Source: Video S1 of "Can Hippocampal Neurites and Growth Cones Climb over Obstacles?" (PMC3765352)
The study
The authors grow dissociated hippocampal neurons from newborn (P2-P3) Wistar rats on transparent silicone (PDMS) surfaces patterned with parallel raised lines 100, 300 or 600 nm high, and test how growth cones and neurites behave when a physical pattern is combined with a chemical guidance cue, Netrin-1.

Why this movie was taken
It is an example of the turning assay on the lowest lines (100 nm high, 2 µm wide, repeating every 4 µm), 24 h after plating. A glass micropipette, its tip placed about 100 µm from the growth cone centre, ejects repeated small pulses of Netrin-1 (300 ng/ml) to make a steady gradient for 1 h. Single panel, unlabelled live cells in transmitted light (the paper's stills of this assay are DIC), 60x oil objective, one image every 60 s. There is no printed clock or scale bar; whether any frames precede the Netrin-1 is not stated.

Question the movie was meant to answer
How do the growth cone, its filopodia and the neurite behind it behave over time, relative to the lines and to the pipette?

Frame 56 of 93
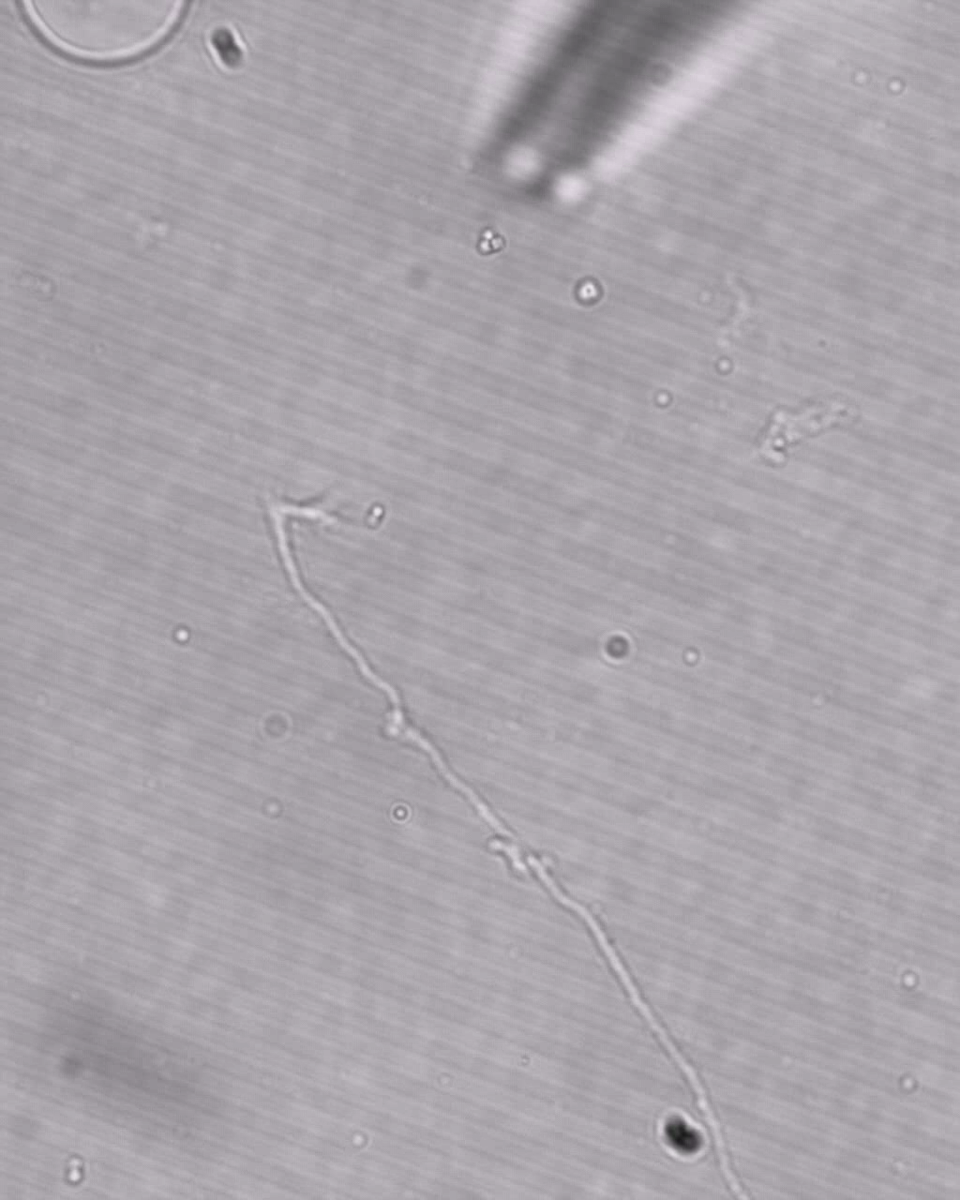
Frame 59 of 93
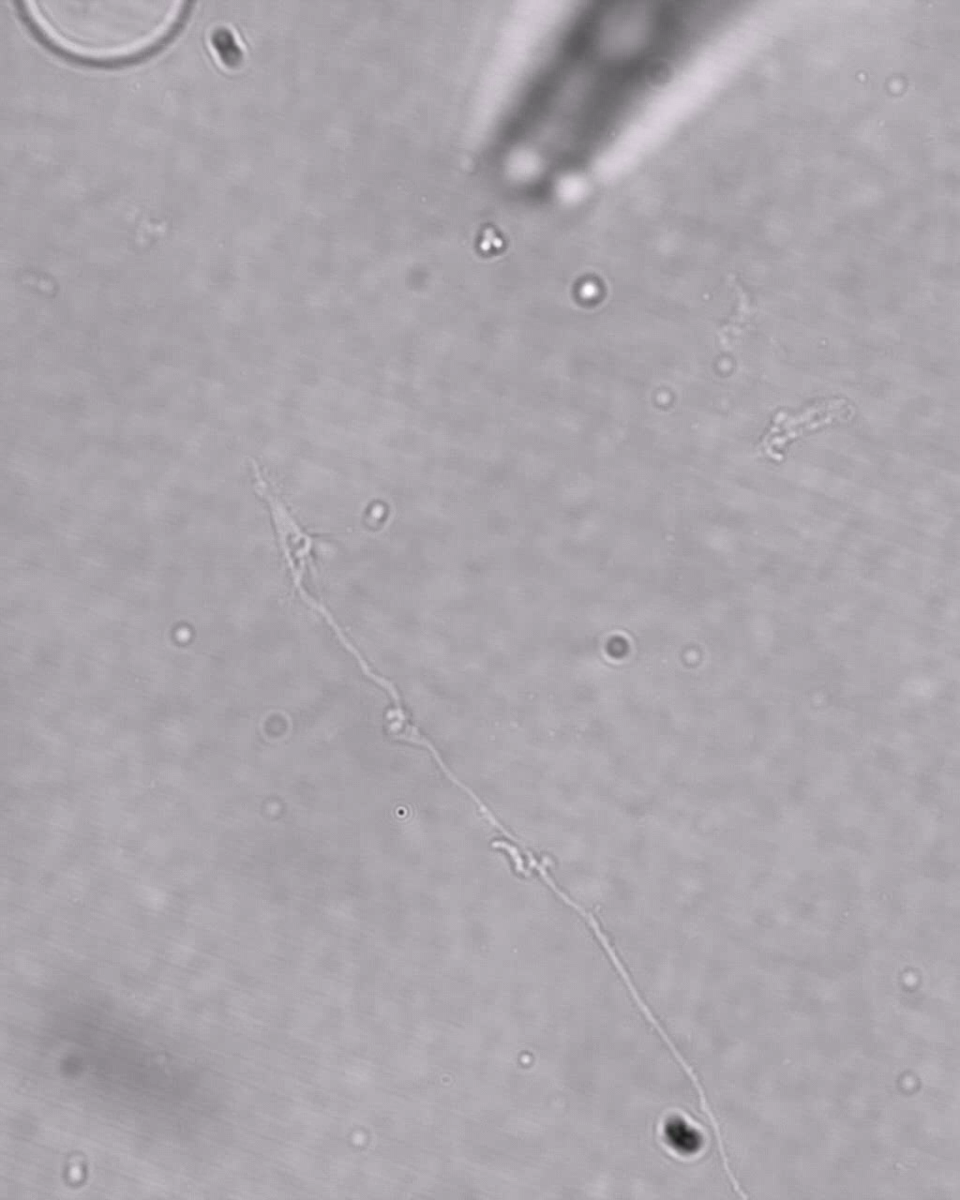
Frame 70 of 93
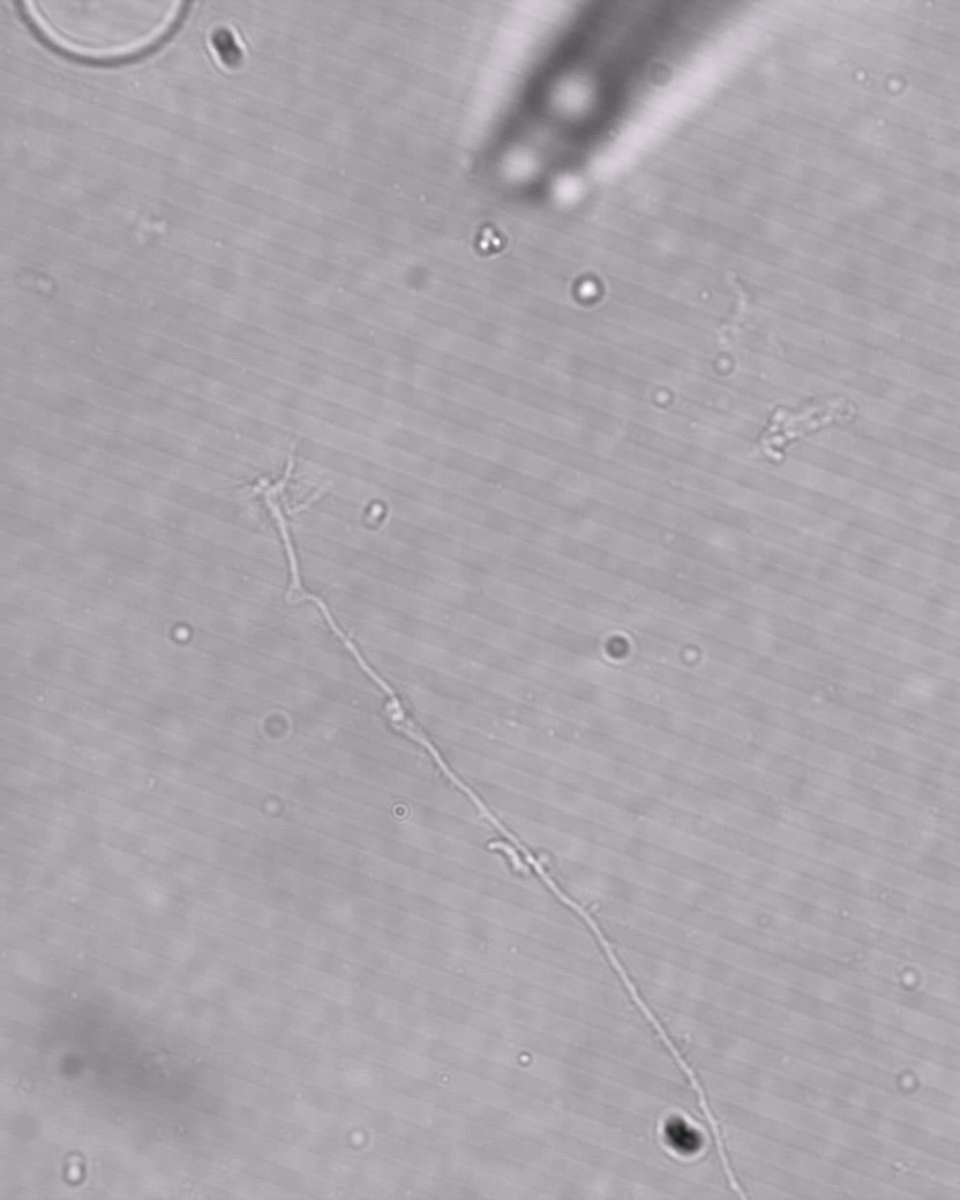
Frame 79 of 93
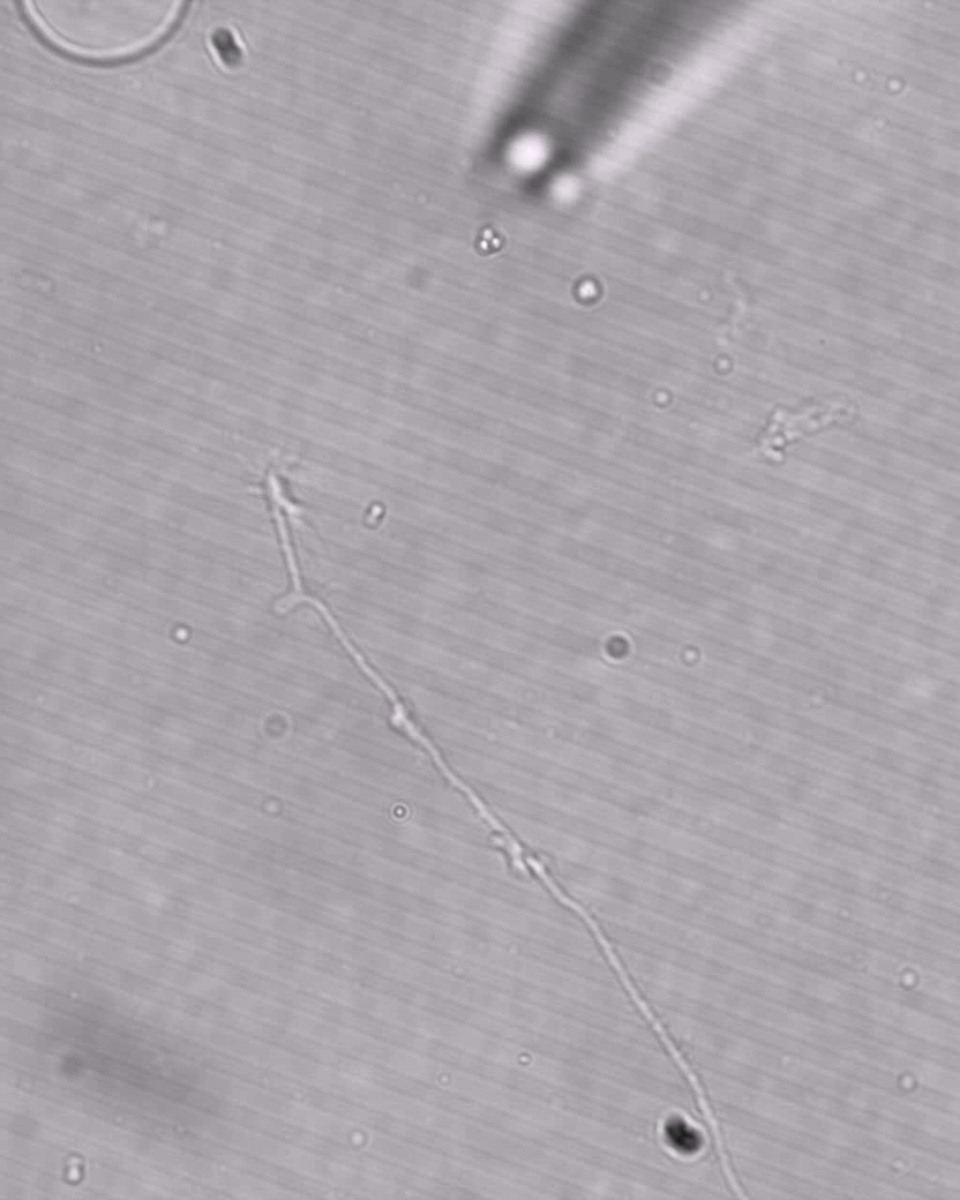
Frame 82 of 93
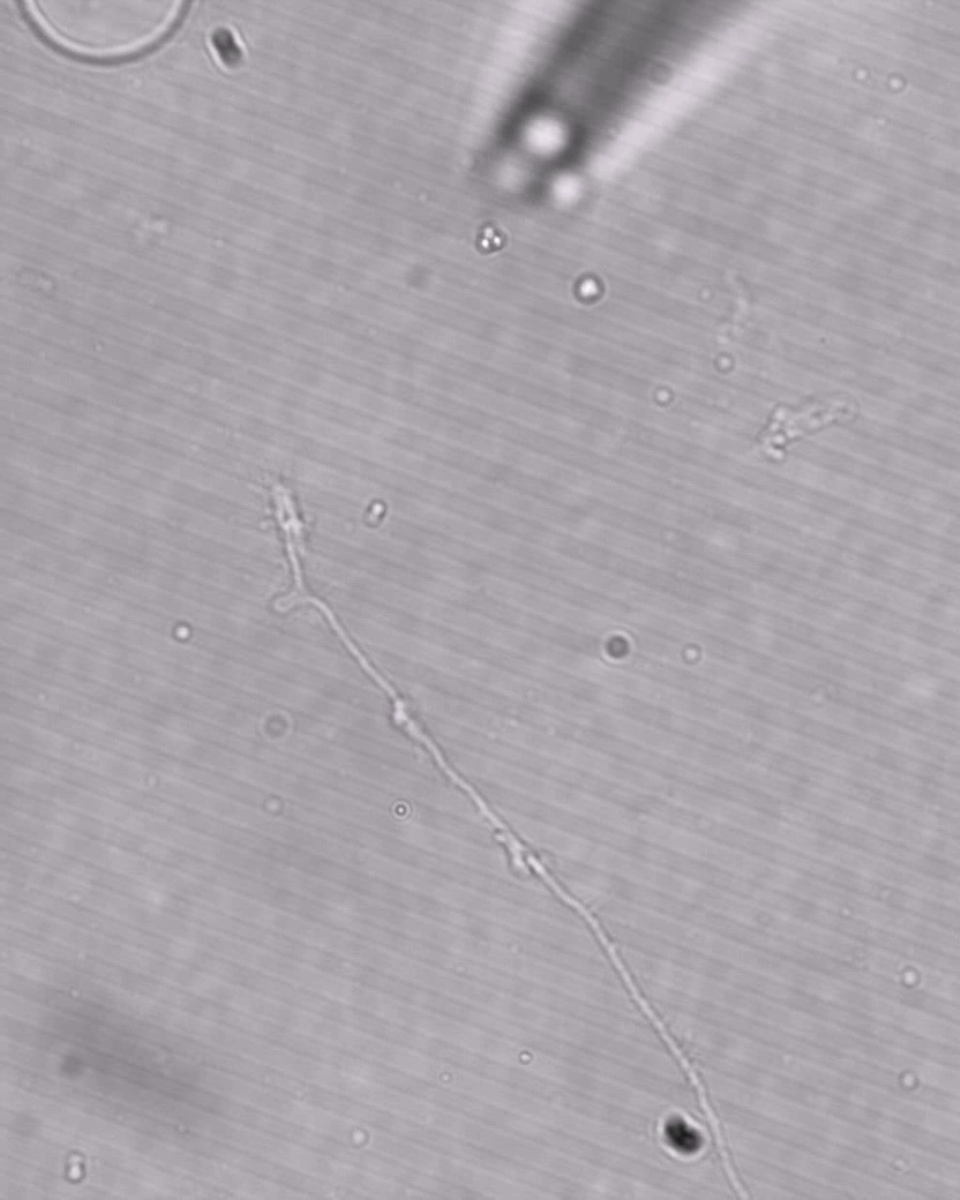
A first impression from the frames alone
The cone folds to the side twice, in opposite directions, and recovers both times through a looped head and a renewed forward process. Seen: in frame 56 the front drops back about 4 µm and a 6-7 µm process lies at a right angle toward the pipette side. The next new image (59) has a broad base containing a small loop, with a forward process restored. In frame 90 the front loses about 5 µm of forward reach and a 6-7 µm segment lies at a right angle on the opposite side. Frame 91 is a lumpy head with gaps, and by frame 93 a forward process is restored. Inference: both may be one mechanical routine in which forward anchorage is lost, the tip is pulled over by filopodia on one side, slack membrane loops up and the tip reopens. If so, the sideways process in frame 56 may be a folded tip rather than new growth along the ridges, and the frame 90 hook need not be repulsion. The opposite directions argue against a single guidance cue causing both.

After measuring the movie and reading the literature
Growth cone tip bends sideways, then straightens
In one movie of one nerve cell, the growing tip is twice seen turned about 80-100 degrees sideways, once to each side, and soon points forward again; its traced length is almost the same just before and during each turn, which fits a soft tip bending over, but the images are too far apart to rule out one process shrinking while another grows.

What could not be tested comes first. No image catches a swing in progress, there is no adhesion or membrane label, and no vehicle or flat-surface movie. Whether the tip lets go of the substrate is therefore unknown, and so is whether filopodia pull it over. The reader's proposed routine through a looped head was testable and came out against: looped or swollen heads occur at frames 67 and 81 without a hook, and the loop of 59 sits on the flank behind the old corner while the clump of 91 is at the tip.

The sideways shapes themselves are real, in one cell. In frame 56 the last few micrometres stand at 104° to the shaft on the pipette side; the images before and after point forward. In frame 90 the end curves 79° to the other side and points forward again by 91-92, regaining its length by 93. Debris is stable and in 2 of 2 hooks the shaft below the corner stays in place. Frames 56-58 are one held image, so event 1 has no known duration. Frame 6 looks like a third case, so 'twice' is probably low, but it was not traced, and an automatic detector could not give a rate.

Does the tip bend, or does one process shrink as another grows? Traced length is 25.4 then 24.8 µm into the first hook, and 18.5 then 19.0 µm into the second, with errors of 0.5-0.7 µm, while end-to-end distance drops by 7.5 and 4.1 µm (scale). The reader's refuting sign, a rising contour, is absent in 2 of 2. But length then falls 3.5 µm from 90 to 91, and had changed 2.3 µm from 88 to 89 with no hook. Tips were placed by hand, and frame 56 may be traced 1-2 µm short. Bending is the better reading for 90, where the arm continues the shaft smoothly. Frame 56 is ambiguous: pronged arm, forward stub, 7° from the ridges. At 49° from the ridges, frame 90 rules out ridge-following as a shared cause. Opposite directions argue against one steady cue but do not exclude Netrin-1.

The paper cites the movie only for filopodia moving in all directions. Fig. 1G shows another cone in a hook, classed as repulsion. The PBS control pictures, Fig. S2, could not be displayed. The nearest work opened is transient fold collapse in NG108-15 cells, with pivoting filopodia also known. What remains new is small: a whole-tip bend to either side in one hippocampal neurite. The other movie showed none before drug.

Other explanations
(a) Forward filopodia withdraw while a lateral process extends from the neck: about 40% for at least one of the two hooks, most likely 56. For: prongs and forward stub in 56; other frames (12, 65, 66, 72, 77) have forward and lateral processes together. Against: contour match in 2 of 2; smooth curved shaft in 90.

(b) Growth along ridges: possible for 56 (7 deg), not for 90 (49 deg); about 10% for 56, not a common cause.

(c) Netrin-1 attraction then repulsion: about 10%. Opposite directions and quick return argue against one steady cue. The 56 arm is on the pipette side but by eye about 55-60 deg away from the pipette direction. Not excluded, because there is no vehicle movie of this kind.

(d) Focus or drift artefact: about 2%; debris stable, shafts overlap.

(e) A small retraction, possibly with swelling: likely for 90 to 91 (contour down 3.5 µm), after the hook, and it coexists with the main reading.

The rivals overlap, so the figures do not sum to 100%.

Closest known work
Nearest opened: PMC3705140, fold collapse in NG108-15 growth cones: filopodia merge, kink and fold onto the central domain within minutes, shaft not retracted, transient. Same: local kinks, stable shaft, transient. Differs: separate actin bundles of a wide cone fold back; here a narrow tip as a whole appears turned sideways. What is left as new: only the whole-tip, either-side, reversible bend in a hippocampal neurite, in 2 traced events of one cell.

PMC2034605 (opened) and PMC3749134 (opened), the latter also on hippocampal cones: filopodia pivot and push beads sideways, lamellipodia exert lateral force. Same kind of motion at smaller scale.

PMC5736583 (opened): right-screw filopodial rotation with clockwise neurite turning; here the two directions are opposite.

PMC5741660 (opened): actin-wave arrival gives transient 15-20 µm cone retraction and enlargement; axial, no side hook described in the passages read.

PMC4624864 (not opened, abstract): traction fluctuations in growing axons.

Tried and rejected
Automatic bend detector: rejected as a counter, since it flags ordinary filopodia (14) as often as the events and misses faint frames. Contour length as a decisive test: weakened by 2.3 and 3.5 µm changes between neighbouring images outside or after a hook. Looped head as a fixed recovery stage: rejected (67, 81 without hook; different loop positions in 59 and 91). Ridge growth as common cause: rejected by angle. First FFT period of 14.4 px: third harmonic of 43.1 px.

